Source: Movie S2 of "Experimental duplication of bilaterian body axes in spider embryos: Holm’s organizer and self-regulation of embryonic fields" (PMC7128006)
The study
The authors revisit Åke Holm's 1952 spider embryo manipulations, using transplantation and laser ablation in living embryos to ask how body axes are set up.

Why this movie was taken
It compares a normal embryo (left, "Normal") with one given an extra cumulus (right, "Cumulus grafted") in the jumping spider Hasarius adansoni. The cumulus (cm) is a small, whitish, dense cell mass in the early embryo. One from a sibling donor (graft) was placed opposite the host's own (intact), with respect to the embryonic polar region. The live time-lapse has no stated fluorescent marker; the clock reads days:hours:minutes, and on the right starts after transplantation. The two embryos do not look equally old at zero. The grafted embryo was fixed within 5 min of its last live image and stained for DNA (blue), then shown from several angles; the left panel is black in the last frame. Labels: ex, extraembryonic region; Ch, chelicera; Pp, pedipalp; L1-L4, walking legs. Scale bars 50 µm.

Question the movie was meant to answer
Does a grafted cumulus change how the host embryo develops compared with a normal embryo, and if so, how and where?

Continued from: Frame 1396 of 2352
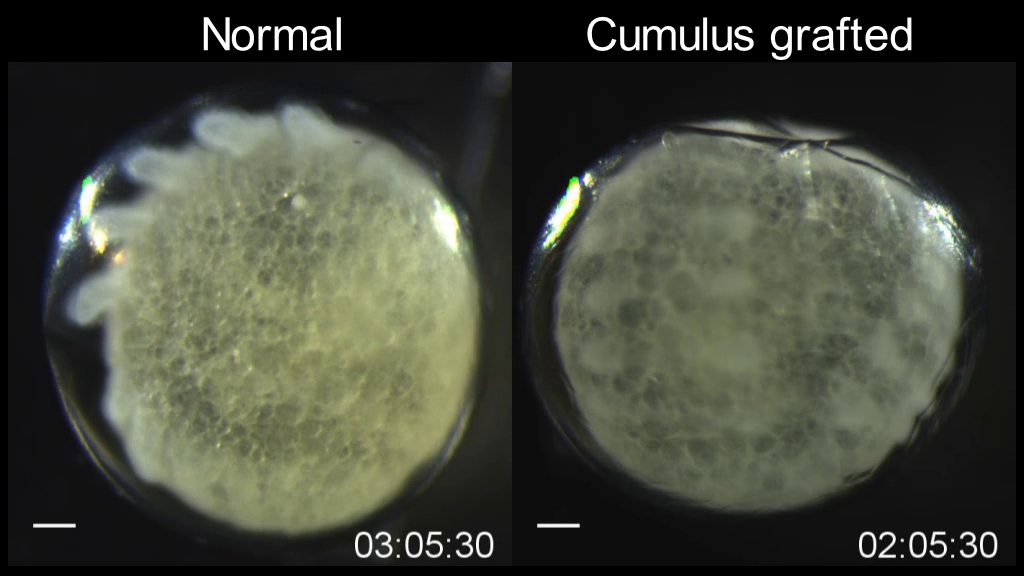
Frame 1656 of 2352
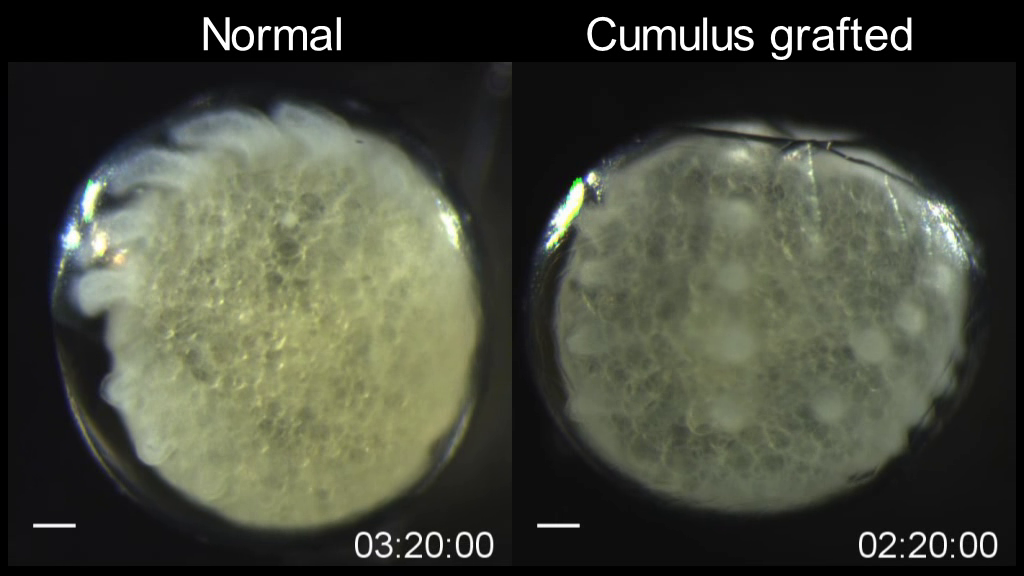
The grafted host is now probably growing limbs in several rows. From about 58 h, two round bodies stand out on the flank near the donor cumulus, and by 68 h there are three or four. Beyond them, the lobes in profile sharpen into separate small projections. Meanwhile the broad central blocks condense into a single line of rounder bodies, and small bumps appear along the opposite margin. Their regular spacing suggests limb buds, seen face-on in the centre and partly edge-on at both margins, in as many as four rows. Yolk-exposing mesh separates the rows. Two germ bands would explain this, and any one gap could be a ventral split or extraembryonic tissue, so the earlier idea of one segmented field between two dorsal flanks is too simple.

The normal embryo keeps elongating its legs, which now curve and overlap. Behind L4, two low swellings become distinct rounded buds by about 85-88 h; in spiders, opisthosomal buds form book lungs, tracheae or spinnerets. Pale tissue gradually covers the yolk near this region, perhaps as embryonic tissue spreads dorsally.

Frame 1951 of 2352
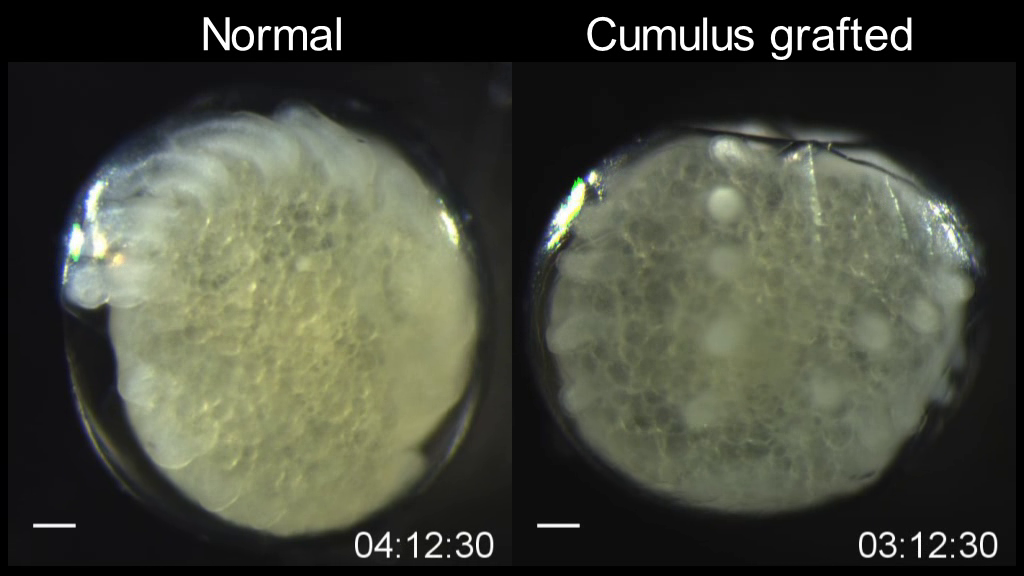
The grafted host's limb rows now look convincing. On the margin away from the graft, low bumps become three or four rounded projections, the central bodies persist in line while the one nearest the wound brightens into a compact sphere, and the flank toward the graft carries an arc of about four. Small projections also remain along the margin beyond that arc. A single germ band has only two limb rows, so a third, and probably a fourth, favours two germ bands, as expected if the graft created a second dorsal side and thereby split the ventral field. Individual limbs still cannot be named, and end-on viewing may hide their length.

In the normal embryo, the legs lengthen and curve closer together, and L4's tip becomes rounded with a constriction behind it, perhaps an early joint. The opisthosomal buds broaden. Smooth pale tissue spreads farther over the yolk, probably as the body walls grow dorsally, and a notch deepens from about 97 h on the margin opposite the legs, perhaps separating the posterior lobe from the neighbouring tissue.

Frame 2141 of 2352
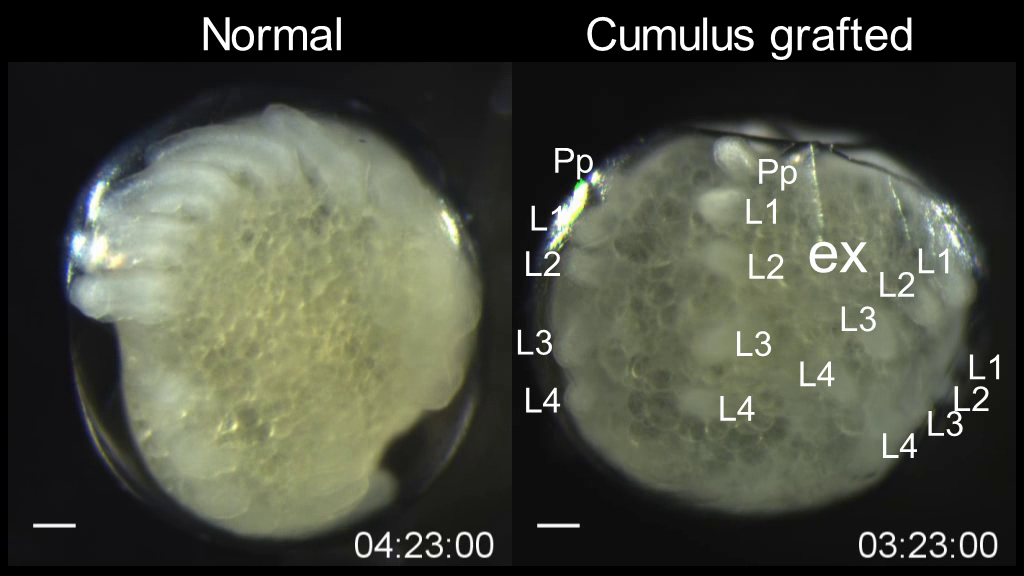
The grafted host is patterning two sets of legs. The labels, from about 89 h, identify four rows of L1-L4, with pedipalps in two of them, and confirm that the small projections beyond the arc are a fourth row. A normal spider has two leg rows, so this is strong evidence for two germ bands. The ex territory lies between the central row and the arc, which converge toward their L4s. These rows probably belong to different bands facing across the graft-induced dorsal side, while the bands draw closer, and perhaps join, posteriorly. Over 10.5 h, the central L1 changes from a sphere to an elongated bud leaning toward the row on the margin away from the graft. Spider legs normally point ventrally, so those two rows are probably partners, with the yolk between them exposed by a ventral split.

In the normal embryo, body-wall tissue narrows the exposed yolk further. The posterior notch widens, especially after about 115 h, leaving a distinct tail tip, probably as head and opisthosoma separate.

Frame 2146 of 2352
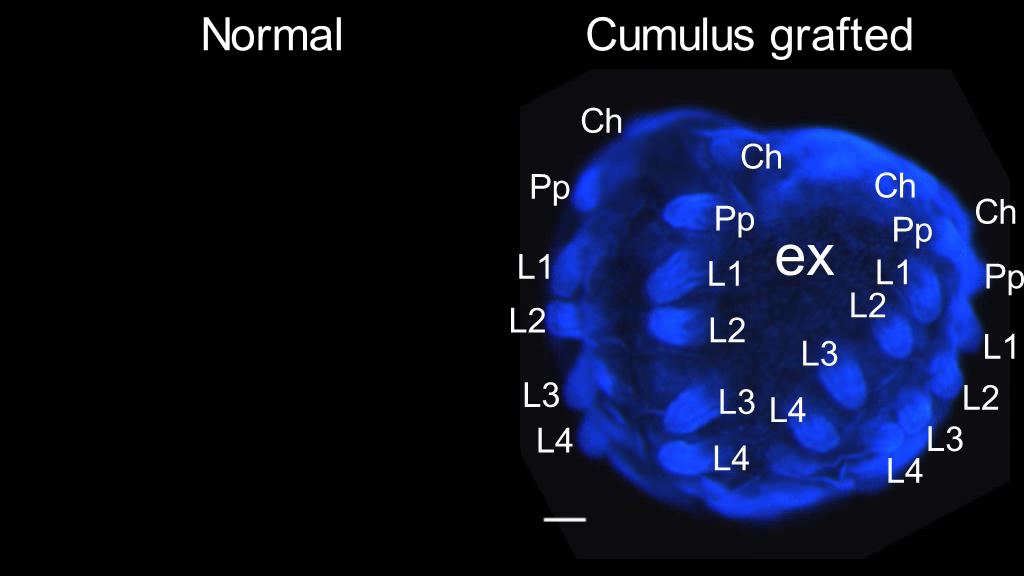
The stained host carries two complete sets of prosomal appendages: each of the four rows runs from chelicera (Ch) through pedipalp to L4, where live imaging had named pedipalps in only two rows and no chelicerae. Fixation came within 5 min, so the DNA stain reveals existing anatomy rather than new growth. Limb buds are densely packed with nuclei, while the ex territory between the two inner rows is nearly dark, as expected for sparse, flattened cells over yolk.

The limbs flanking ex point away from it, each toward the outer row on its own side. This supports the earlier pairing, with ex as a dorsal region shared by two germ bands. The bands lie apart anteriorly but converge behind the L4s into continuous nuclear-rich tissue, suggesting a shared or fused posterior. The graft therefore probably split the ventral field by inducing a second dorsal side, though this stain cannot show BMP signalling or separate donor from host cells.

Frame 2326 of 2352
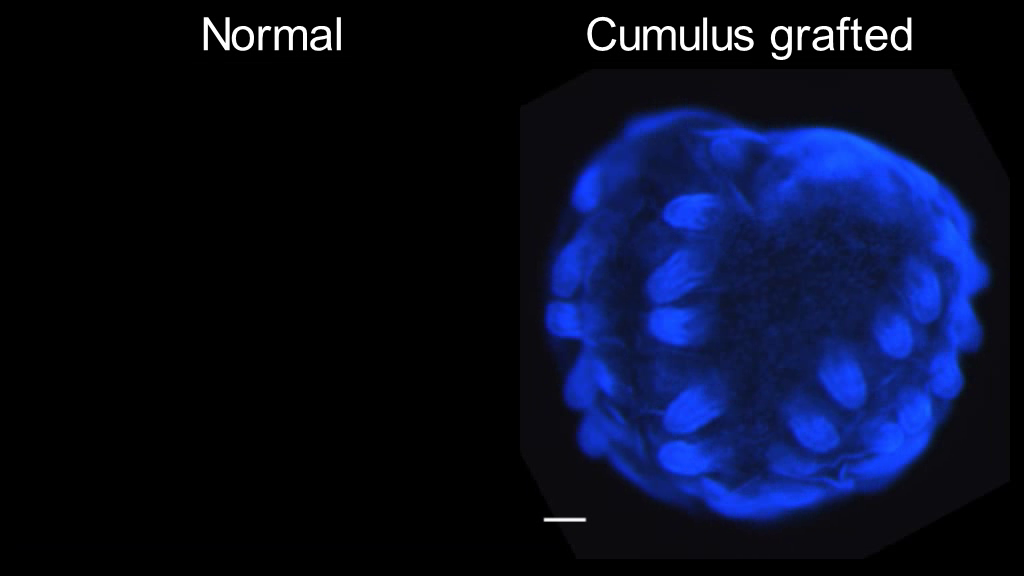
The grafted host is fixed, so nothing develops here; turning it shows how its two sets of appendages fit into one body. From either flank, two rows of limb buds lie opposite each other across a dim strip, each row carrying at least four or five densely nucleated buds. Each outer row thus has an inner partner, completing a bilateral germ band on both sides of the graft-side ex, which supports the earlier pairing.

Seen from the posterior, the inner rows converge toward one fainter mass of blocks, probably opisthosomal segments. In the flank views the outline comes to a single small point and no second tail is clear, though that point cannot be identified with confidence. This strengthens the case for a shared posterior, although fusion after separate formation would look the same; in tarantulas twinned by cumulus grafting, the two bodies share the segment addition zone at early germ-band stages (PMC7128004). Another view shows few limbs, with scattered weakly stained nuclei beside a rounded, nuclear-rich dome. It may include the host's own dorsal side, a head lobe or both.

The anatomy therefore fits two dorsal sides separating two ventral germ bands, as expected if the graft induced a second dorsal–ventral axis. Without a sham graft, injury effects are not excluded.

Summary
A spider embryo sets its dorsal side with the cumulus, a migrating cell group that in *Parasteatoda* sends BMP signals to the overlying epithelium (PMC5574703). In the normal embryo, a primary thickening forms by about 5 h and the cumulus separates from it at about 16-17 h. The cumulus travels outward as a compact group until it leaves view near 34 h. Tissue behind it thins over yolk from about 23 h, beginning the extraembryonic region, while embryonic tissue gathers into a germ band. From about 34 h the whole visible surface also turns, which accounts for much of the apparent exchange between the two tissues. Limb buds show by about 67 h and lengthen into legs by about 78 h.

In the grafted host, the donor cumulus moves outward to the wounded rim within about 6 h. Tissue near the host's own cumulus becomes extraembryonic by about 11 h after transplantation, and a second extraembryonic region appears beside the donor cumulus from about 19 h, as the surface begins moving away from the graft. Limb rows emerge from about 46-68 h, and four are labelled by about 89 h. DNA staining shows that each runs from chelicera to L4, giving two sets of prosomal appendages that converge posteriorly.

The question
Yes. The grafted embryo makes an extra extraembryonic region on the graft side (frame 866), then four appendage rows instead of two (frames 1396-2146). The rows flanking the new region point away from it, each toward an outer partner, and the rotated views (frames up to 2326) fit two germ bands separated by two dorsal sides. The movie therefore answers clearly how and where this embryo differs. It answers the causal part only partly: it shows one host, no sham graft and no donor-cell or BMP marker. Other evidence favours induction over injury. In the same paper's ablation movie in *P. tepidariorum*, an embryo lasered beside its cumulus still forms an extraembryonic region on time, whereas one whose cumulus is hit does not. In a tarantula, cumulus grafts raise BMP-pathway activity around themselves, as do many BMP4-soaked beads but not control beads (PMC7128004).

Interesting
1. The normal cumulus slows near 19-21 h, covering only about 15 µm in 2 h, and again near 24 h, then resumes. Its cells may regroup or wait for cues. I am moderately sure of the first pause; foreshortening weakens the second. Tracking labelled cumulus cells in three dimensions, in several embryos, would test this.

2. The graft-side extraembryonic region becomes clear roughly 8 h after the host's own. The donor cells may need to heal in, or prospective ventral tissue may respond slowly. I am fairly unsure, because the wound hides early thinning and the surface is then moving so as to bring the graft side into view, so much of the delay could be one of visibility. Phosphorylated Mad staining at timed intervals, with sham grafts, would date the signalling response.

3. The two inner appendage rows lie apart anteriorly but converge behind L4. Dorsal–ventral identity may be duplicated while the posterior organiser stays single. Tarantula twins made by cumulus grafting share a segment addition zone at early germ-band stages (PMC7128004), which favours bands that arose joined. I am fairly sure of the convergence, less so of its origin here. Following a posterior marker such as *caudal*, with live nuclear labelling, would distinguish arising joined from fusing later.

